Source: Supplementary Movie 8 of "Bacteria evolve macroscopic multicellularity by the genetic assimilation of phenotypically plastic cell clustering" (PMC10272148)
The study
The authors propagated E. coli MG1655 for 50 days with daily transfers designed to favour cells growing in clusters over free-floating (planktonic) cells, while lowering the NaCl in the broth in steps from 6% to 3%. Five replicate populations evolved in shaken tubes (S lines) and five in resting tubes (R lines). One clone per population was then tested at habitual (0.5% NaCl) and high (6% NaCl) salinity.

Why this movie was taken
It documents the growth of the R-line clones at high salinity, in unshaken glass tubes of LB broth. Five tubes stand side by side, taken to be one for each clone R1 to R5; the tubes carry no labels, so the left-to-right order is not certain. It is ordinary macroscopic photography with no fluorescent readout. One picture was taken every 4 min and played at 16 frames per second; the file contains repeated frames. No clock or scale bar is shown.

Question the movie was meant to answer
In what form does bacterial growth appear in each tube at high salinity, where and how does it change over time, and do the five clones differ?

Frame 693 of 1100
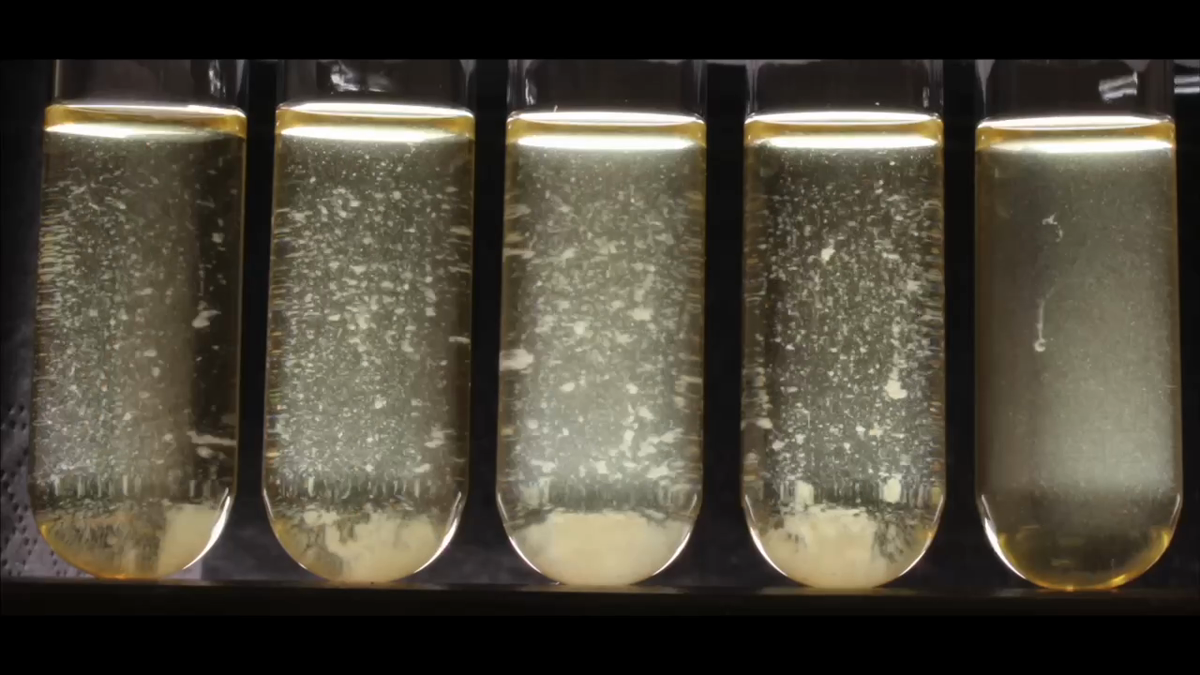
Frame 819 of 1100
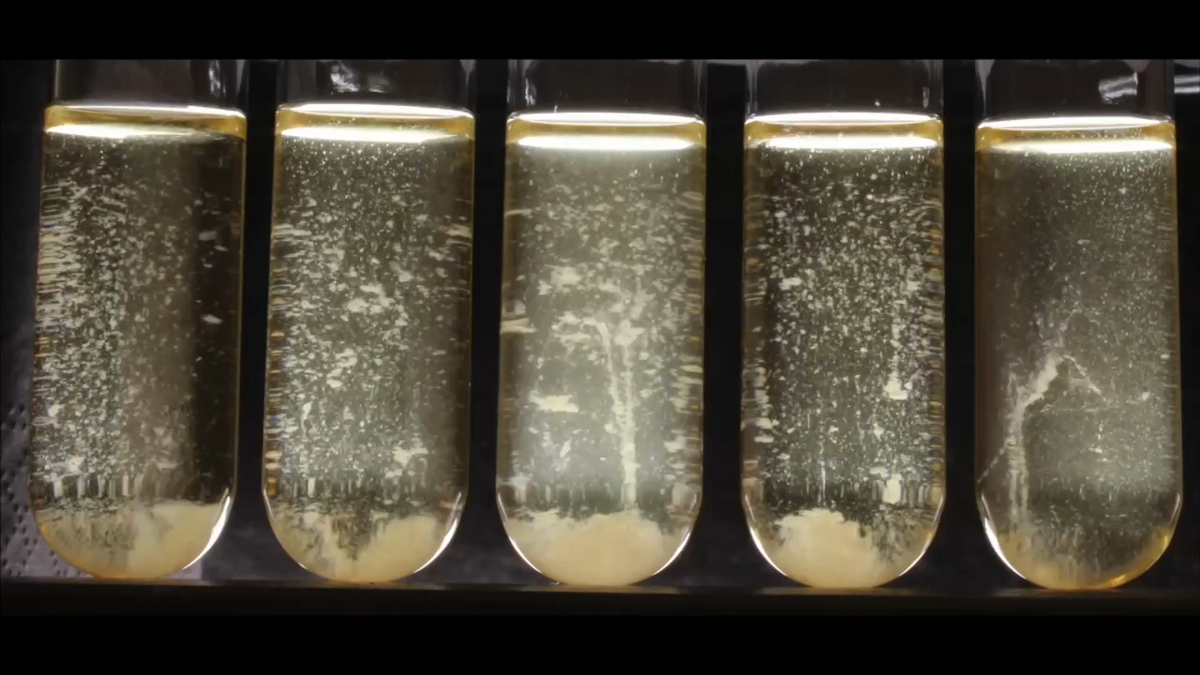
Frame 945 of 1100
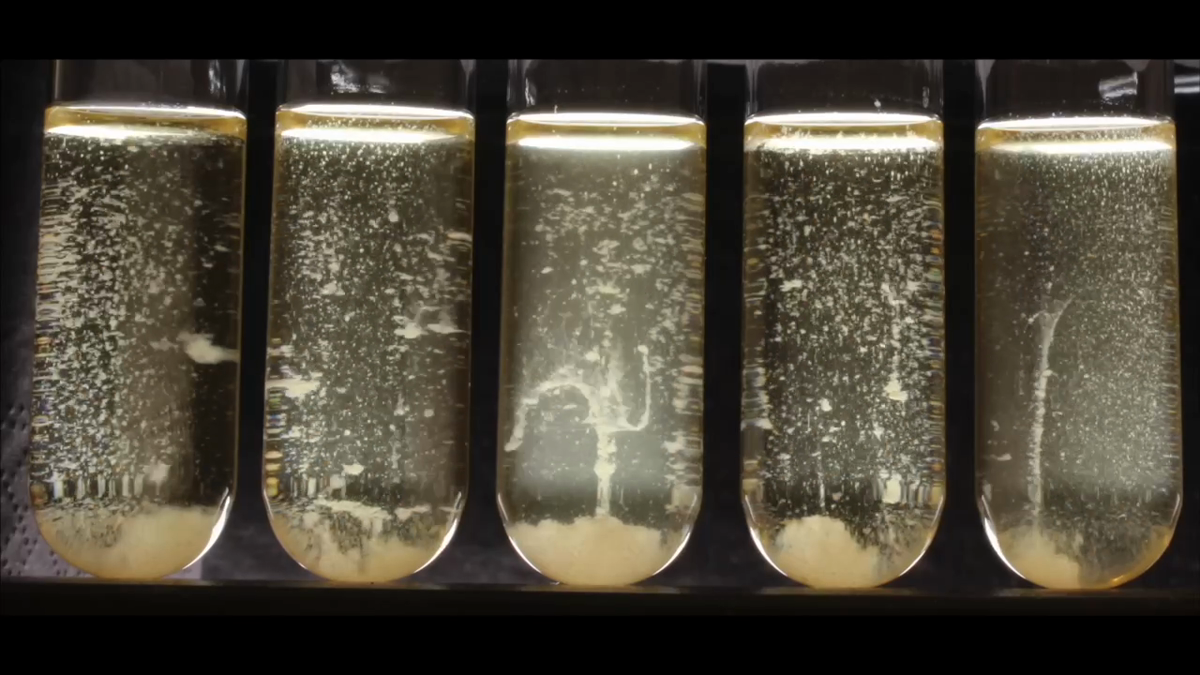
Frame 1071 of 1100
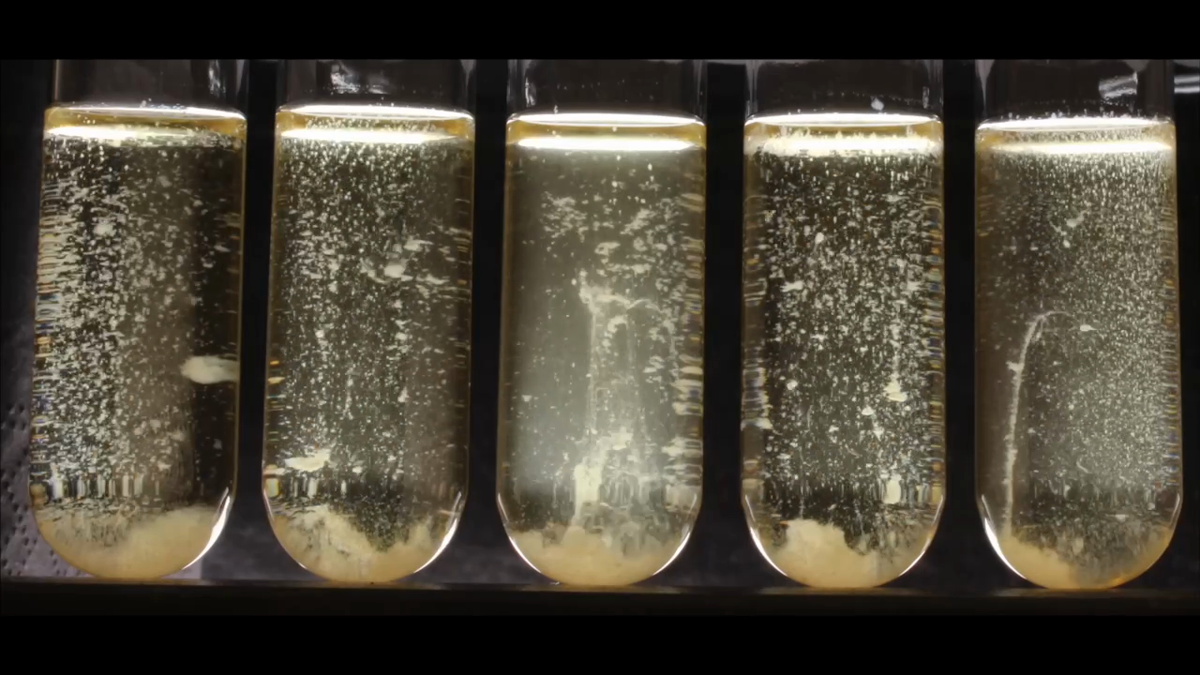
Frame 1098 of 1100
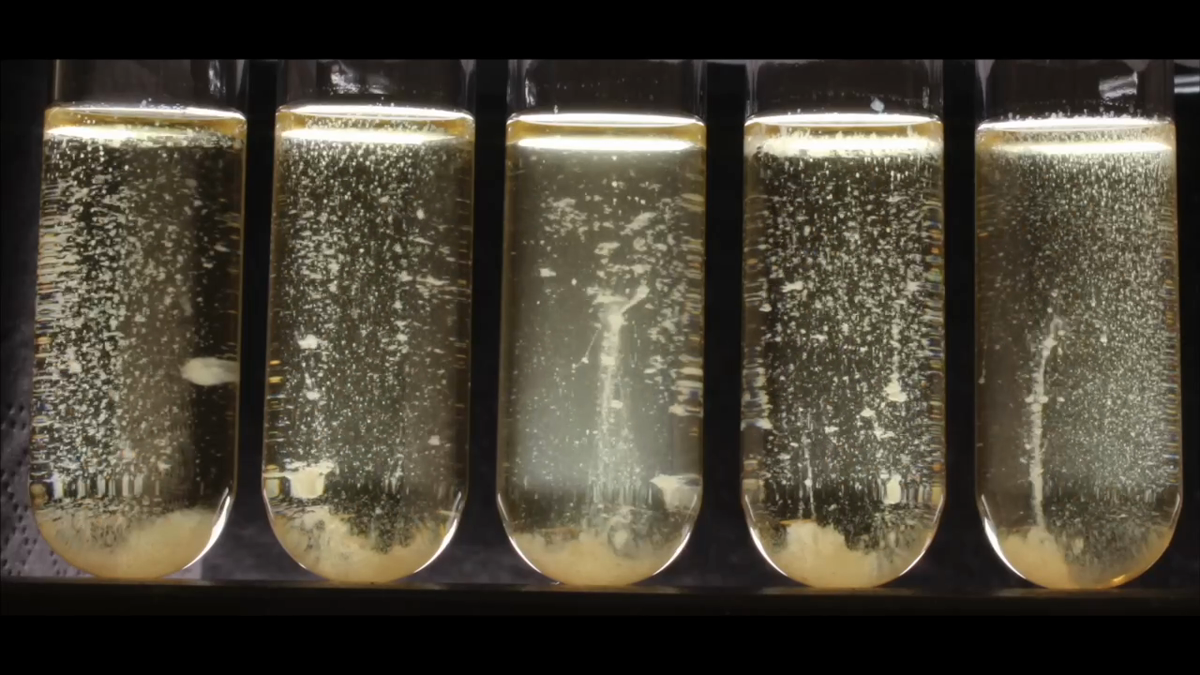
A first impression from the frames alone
A sharply bounded pocket without haze opens beneath the third clone's arch. Seen: the space under the arm darkens, and by 1011-1040 it is a well-defined clear dome. The arch itself forms its rim, while hazy broth and thin veils lie above. The third is the haziest tube, so a sharp clear/hazy boundary held for over an hour in a circulating liquid is unexpected. Inference: the visible arms may be the dense edge of a thin cohesive sheet that separates two water bodies or filters out loose cells. Alternatively, clarified fluid rising from the sediment forms a plume, and the strand collects passively at its boundary. If the sheet idea holds, the aggregate divides the culture into compartments, which could create distinct oxygen, nutrient or waste zones. The existing notes mention the pocket but do not explain it.

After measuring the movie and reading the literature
Clear dome under arch is just missing veil
In one tube, the dark dome beneath a bacterial arch holds liquid about as cloudy as the liquid beside it; it looks clear because bright fibres and clumps gather on and above the arch but not beneath it.

What was not tested comes first: there is no side view, tracer, oxygen reading or cell count, and wall flocs hide the right side of the tube, so the comparison liquid is on the left.

In the third tube, very probably clone R3 (Fig. 2b appears to show the same two-armed shape; R3 also keeps the largest broth fraction of the R clones at high salt in Fig. S5), a strand rises from the sediment and an arm droops to the right. Around frames 1005-1043 the space beneath looks like a clean dome with a sharp rim. The first reader proposed clear water held off by a sheet or fed by a plume.

The rim is real; the clear water is not shown. I divided the haze between flocs by its value at the same place at frame 615, before any arch. At 1027-1041 the dome keeps 0.875, the liquid under the opposite arm 0.878 and the liquid left of the aggregate 0.846. In 0 of 20 sampled frames was the dome more than 5% below both; in 7 of 20 it was slightly below the liquid under the other arm. Against my reading, with a later reference (881-911) two of four dome patches were 3% below that liquid, so a very small deficit is possible. The measure follows real clearing in tube 4, 176 to 93, and an imposed 5% dimming.

Why does it look clear? Across the rim the signal drops from about 1.06 to 0.90 of reference because fibres above scatter light. The dome became crisp when fibres crossing it went away between 1021 and 1031. Its dark floor is a shadow band present at frame 201, before growth. Bright particles move inside, and the arch collapses at 1047-1055.

Similar arches appear in the ancestor and in tube 1 of the S-clone movie, 2 of 3 other movies opened. In the ancestor, dome and outside haze agreed within 0.03 in 6 of 6 frames; the S-clone tube gave no valid comparison.

Inference, untested: loose fibres and flocs lodge on the upper and outer side of a drooping strand. The paper pictures the arch, but no passage or figure I opened, including Figs S4, S5 and S8-S10, describes a pocket. The nearest paper opened, on static S. epidermidis aggregates, concerns microscopic compartments. This is a contrast effect of low interest.

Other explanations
1. Cohesive sheet dividing two water bodies or filtering cells (about 5%). For: a net of fibres above the rim; cellulase prevents elongated clusters (Fig. S10). Against: no haze deficit beyond about 3%; no lasting haze jump when the arch collapses at 1047-1055 except fibres passing through. Not directly testable here.
2. Clear plume rising from the sediment, strand collecting at its edge (about 5%). For: the lowest band dimmed after 615. Against: it dimmed equally left and right, and haze inside the dome is at outside level. Flow was not measured.
3. Purely lighting or display, no rim (about 2%). Against: the rim moves with the strand. The shadow band does contribute.
4. Glass swept clean of flocs by the aggregate (about 3%; possible contributor). Static floc counts low in tube 3 fluctuate without a clean trend.

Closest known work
PMC10272148 (source, opened): same strands and apparently the same tube pictured; no claim about a clear pocket. Nearest other paper opened: PMC4070908 (passages), static S. epidermidis cultures with sheets, hanging strands and compartment-like walls. Same: macroscopic sheet-and-strand aggregates in an unstirred tube. Differs: another species, up to about two weeks, microscopic compartments inside aggregates, no clear/hazy boundary in broth. PMC4538384 (opened, passages): flocs sheared into streamers in microfluidic flow; no domes. PMC6605025 (listed only, not opened): review of autoaggregation. What is left as new: nothing biological shown; only the description of a smooth underside and fringed top on drooping strands, seen in 3 tubes of 3 movies including the main one.

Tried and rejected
Haze deficit by percentile background, pre-arch ratio, side-to-side comparison, three references and four dome patches: none beyond about 3%. Exclusion of moving flocs from the dome: not seen; counts inside were higher, though arm movement may add to them. Glass swept clean: noisy. Ancestor dome: not clearer than outside in 6 of 6 frames. Movie 7 tube 1: no valid comparison. Flow: not measured, as 4 min between pictures is too coarse.

